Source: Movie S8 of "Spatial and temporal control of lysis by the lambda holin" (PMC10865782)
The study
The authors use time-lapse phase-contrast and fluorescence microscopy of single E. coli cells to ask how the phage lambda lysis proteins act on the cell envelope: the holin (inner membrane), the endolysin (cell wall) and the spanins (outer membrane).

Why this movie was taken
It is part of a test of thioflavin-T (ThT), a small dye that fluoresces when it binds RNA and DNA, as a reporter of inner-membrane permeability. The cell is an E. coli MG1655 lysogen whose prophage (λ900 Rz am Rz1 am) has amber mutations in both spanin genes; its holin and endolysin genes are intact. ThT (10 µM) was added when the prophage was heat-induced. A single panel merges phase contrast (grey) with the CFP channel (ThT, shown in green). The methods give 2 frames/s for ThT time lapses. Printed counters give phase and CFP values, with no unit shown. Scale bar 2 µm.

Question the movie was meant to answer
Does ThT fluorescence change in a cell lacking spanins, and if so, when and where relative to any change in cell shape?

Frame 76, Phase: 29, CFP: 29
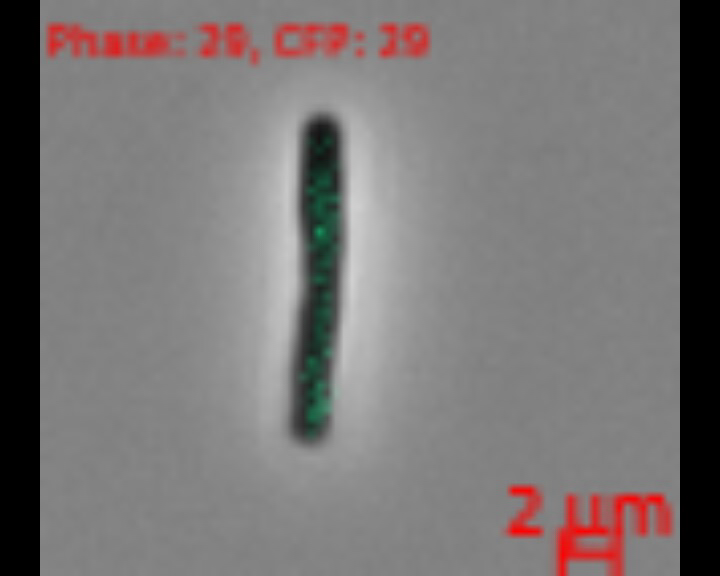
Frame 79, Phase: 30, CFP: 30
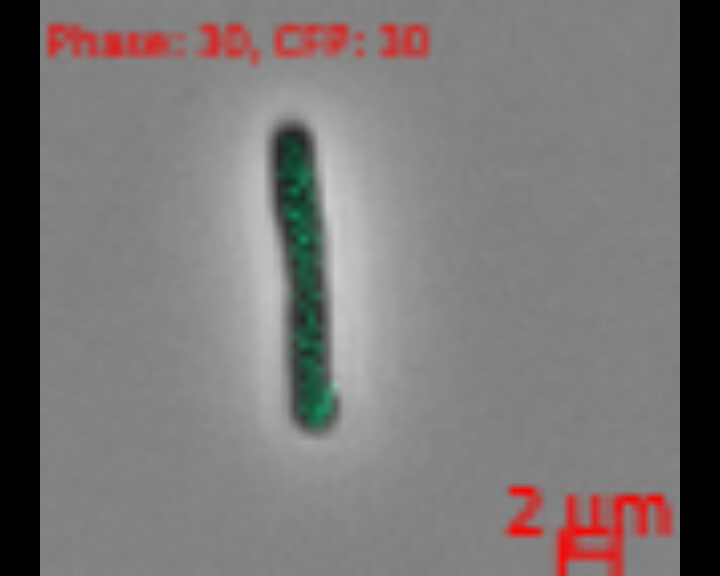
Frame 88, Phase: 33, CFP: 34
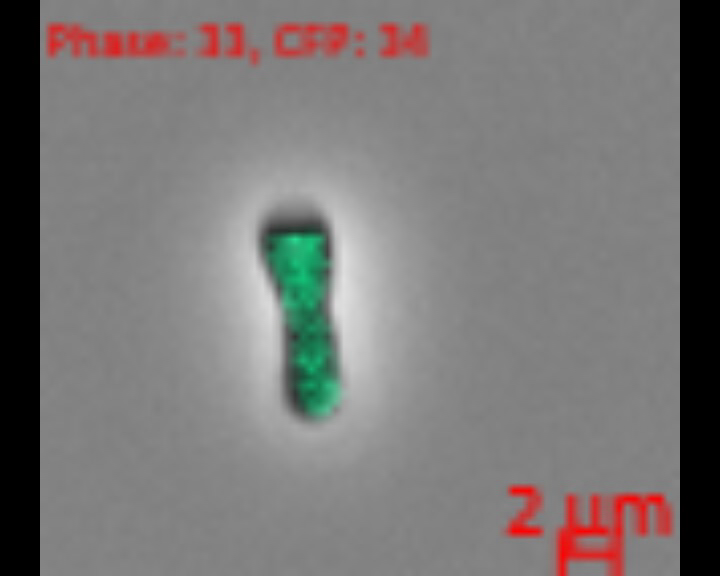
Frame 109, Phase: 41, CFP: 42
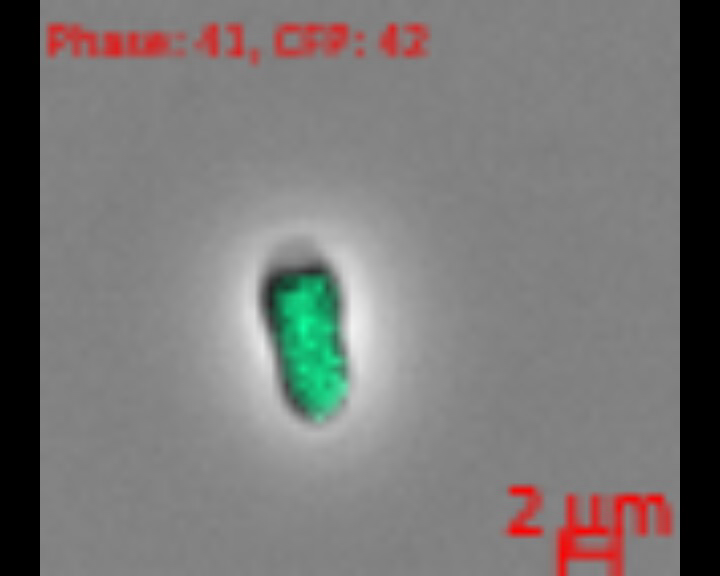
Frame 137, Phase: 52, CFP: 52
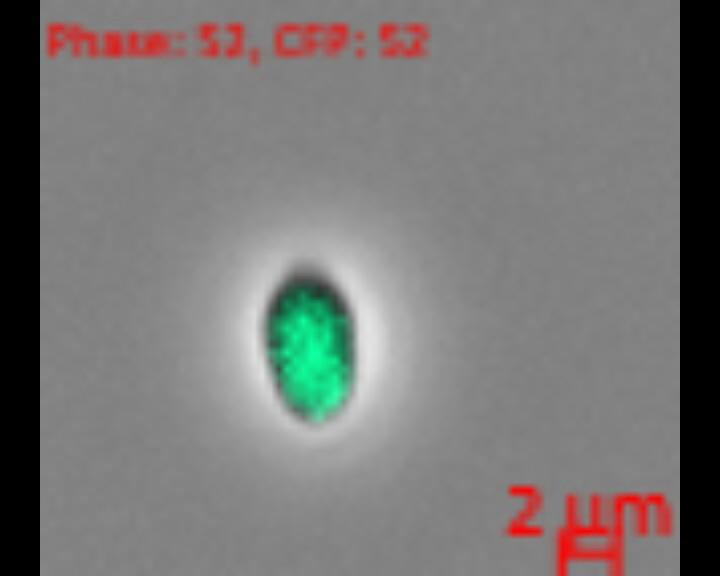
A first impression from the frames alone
A pale, ThT-free cap opens between the dense cytoplasm and a still-closed envelope. Seen: after the free end swells, the dense labelled cytoplasm retracts and leaves a dome about 1 µm deep, about as pale as the medium but bounded by a visible contour. Inference: it may be a greatly expanded periplasm or an outer-membrane blister, so the outer layer has separated from the protoplast at one site while still holding. The background mentions no such compartment. If it is general, it shows where outer membrane goes when holin and endolysin act without spanins.

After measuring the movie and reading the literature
A pale polar pocket opens as cell rounds
In both untreated spanin-less cells that could be checked, a clear pocket appeared at one end of the bacterium while it turned from a rod into a ball, probably where the cell body had pulled away from a still-closed outer membrane, and it later disappeared.

No membrane marker was imaged, so what bounds the cap is inferred. What is seen is this: in 2 of 2 untreated spanin-null cells that I could open, a pale pocket appeared at one pole during the change from rod to sphere.

The cell is a lambda lysogen with working holin and endolysin but no spanins. In the phase-only red channel its swollen pole flattens at frames 84-87, and by frame 90 a grey dome with its own contour covers a flat, dense interface. Where the fit works it is 0.6-1.0 µm deep. It is nearly as pale as the medium (about 140 versus 130 grey) yet 40-55 levels below the flanking halo, while the opposite pole keeps a normal halo. No ThT is displayed there, though the display is thresholded. The dome fades after frame 140 and is gone by about 160-180. Focus, tilt and channel offset are unlikely.

The second cell, Movie S1 clip 2, has a smaller notch with a faint rim, at the pole opposite its swelling. Position is therefore not explained. A Sec-R cell without holin has a larger pocket from its first frame, so a pocket does not require holin. I saw none in 2 wild-type cells before rupture or in 2 EDTA clips, both sampled coarsely. Two Sec-R-only cells show indentations without a visible outer line.

The dense pole moves inward, but apparent body volume rises throughout, about 11 to 21 µm³, so net water loss is not supported. Body area dips, but the dip starts before the cap is clear and recovers only partly, after the cap has faded. That counts against the dome simply storing area. The best reading remains a transient widened periplasm at one pole beneath a closed outer membrane, about 0.7. Cleared fluid inside an inner membrane, or an extruded blister, is not excluded.

The source paper describes polar phase-light spots as plasmolysis bays where the inner membrane retracts, but for holin rafts in rods. Fig 7B prints the cap, probably in this cell, without comment; the spanin-null and ThT passages do not mention it. Intact outer membrane around the final spheres is known, as is tip plasmolysis in an envelope mutant. Ten searches found no report of this transient cap, but older electron microscopy was out of reach. What is left as new is its timing and fate in spanin-null rounding, in two cells: a new instance of a familiar structure.

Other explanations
1. Cleared fluid still inside an inner membrane, or vesiculated inner membrane: about 0.15. For: holes are open and ThT is already in; the display threshold hides weak dye. Against: sharp flat interface and disappearance without visible mixing. Not excluded.
2. Outer-membrane blister extruded beyond the original envelope: about 0.10. For: dome slightly narrower than the body. Against: no outward growth of the contour as the pole shortens. Not excluded.
3. Focus, tilt or phase-halo effect: about 0.04. Against: separate outer contour, normal halo at the opposite pole in the same frames, and recurrence in S1 at another orientation.
4. Merge, compression or channel offset: about 0.01. Against: seen in the phase-only red channel; the green edge follows the dark edge.

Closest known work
PMC10865782 (source, opened) is the nearest. Same: polar phase-light bay read as inner-membrane retraction. Different: there in rods of S105-GFP cells (rafts about 93 s before lysis) and with A52I; here after ThT entry, during rounding without spanins. Left as new: only the timing and fate of the cap in spanin-null conversion, in 2 cells.
PMC5295617 (passages opened): spanin defects leave spherical cells bounded by intact OM (citing Berry 2012). Same end state; no cap in the passages read.
PMC8386018 (passages opened): tip plasmolysis and tip holes in the sacculus of ΔmlaEΔnlpI E. coli. Same polar separation; no phage, no rounding.
PMC10469335, PMC8824477, PMC7156740: search listing only, not opened. Spheroplast and plasmolysis-bay classics are recalled from memory, not retrieved; they may already contain this.

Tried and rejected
Net cytoplasmic water loss: not supported, apparent volume rises at both thresholds. Area stored in the dome then returned: not supported; the fall starts before the cap, recovery starts after it fades and is partial. By hand, the dome (about 4 µm²) less its base (about 2 µm²) would account for only about half of the dip at threshold 90. Focus, tilt, offset: rejected as above. Cap always at the swelling pole: rejected, 1 of 2. Cap needing holin: not supported (S9). Automatic outer-edge fit: unreliable outside about frames 92-110. Not run: frame-by-frame scoring of the EDTA and wild-type clips; Movies S4-S6 (limit of five movies).

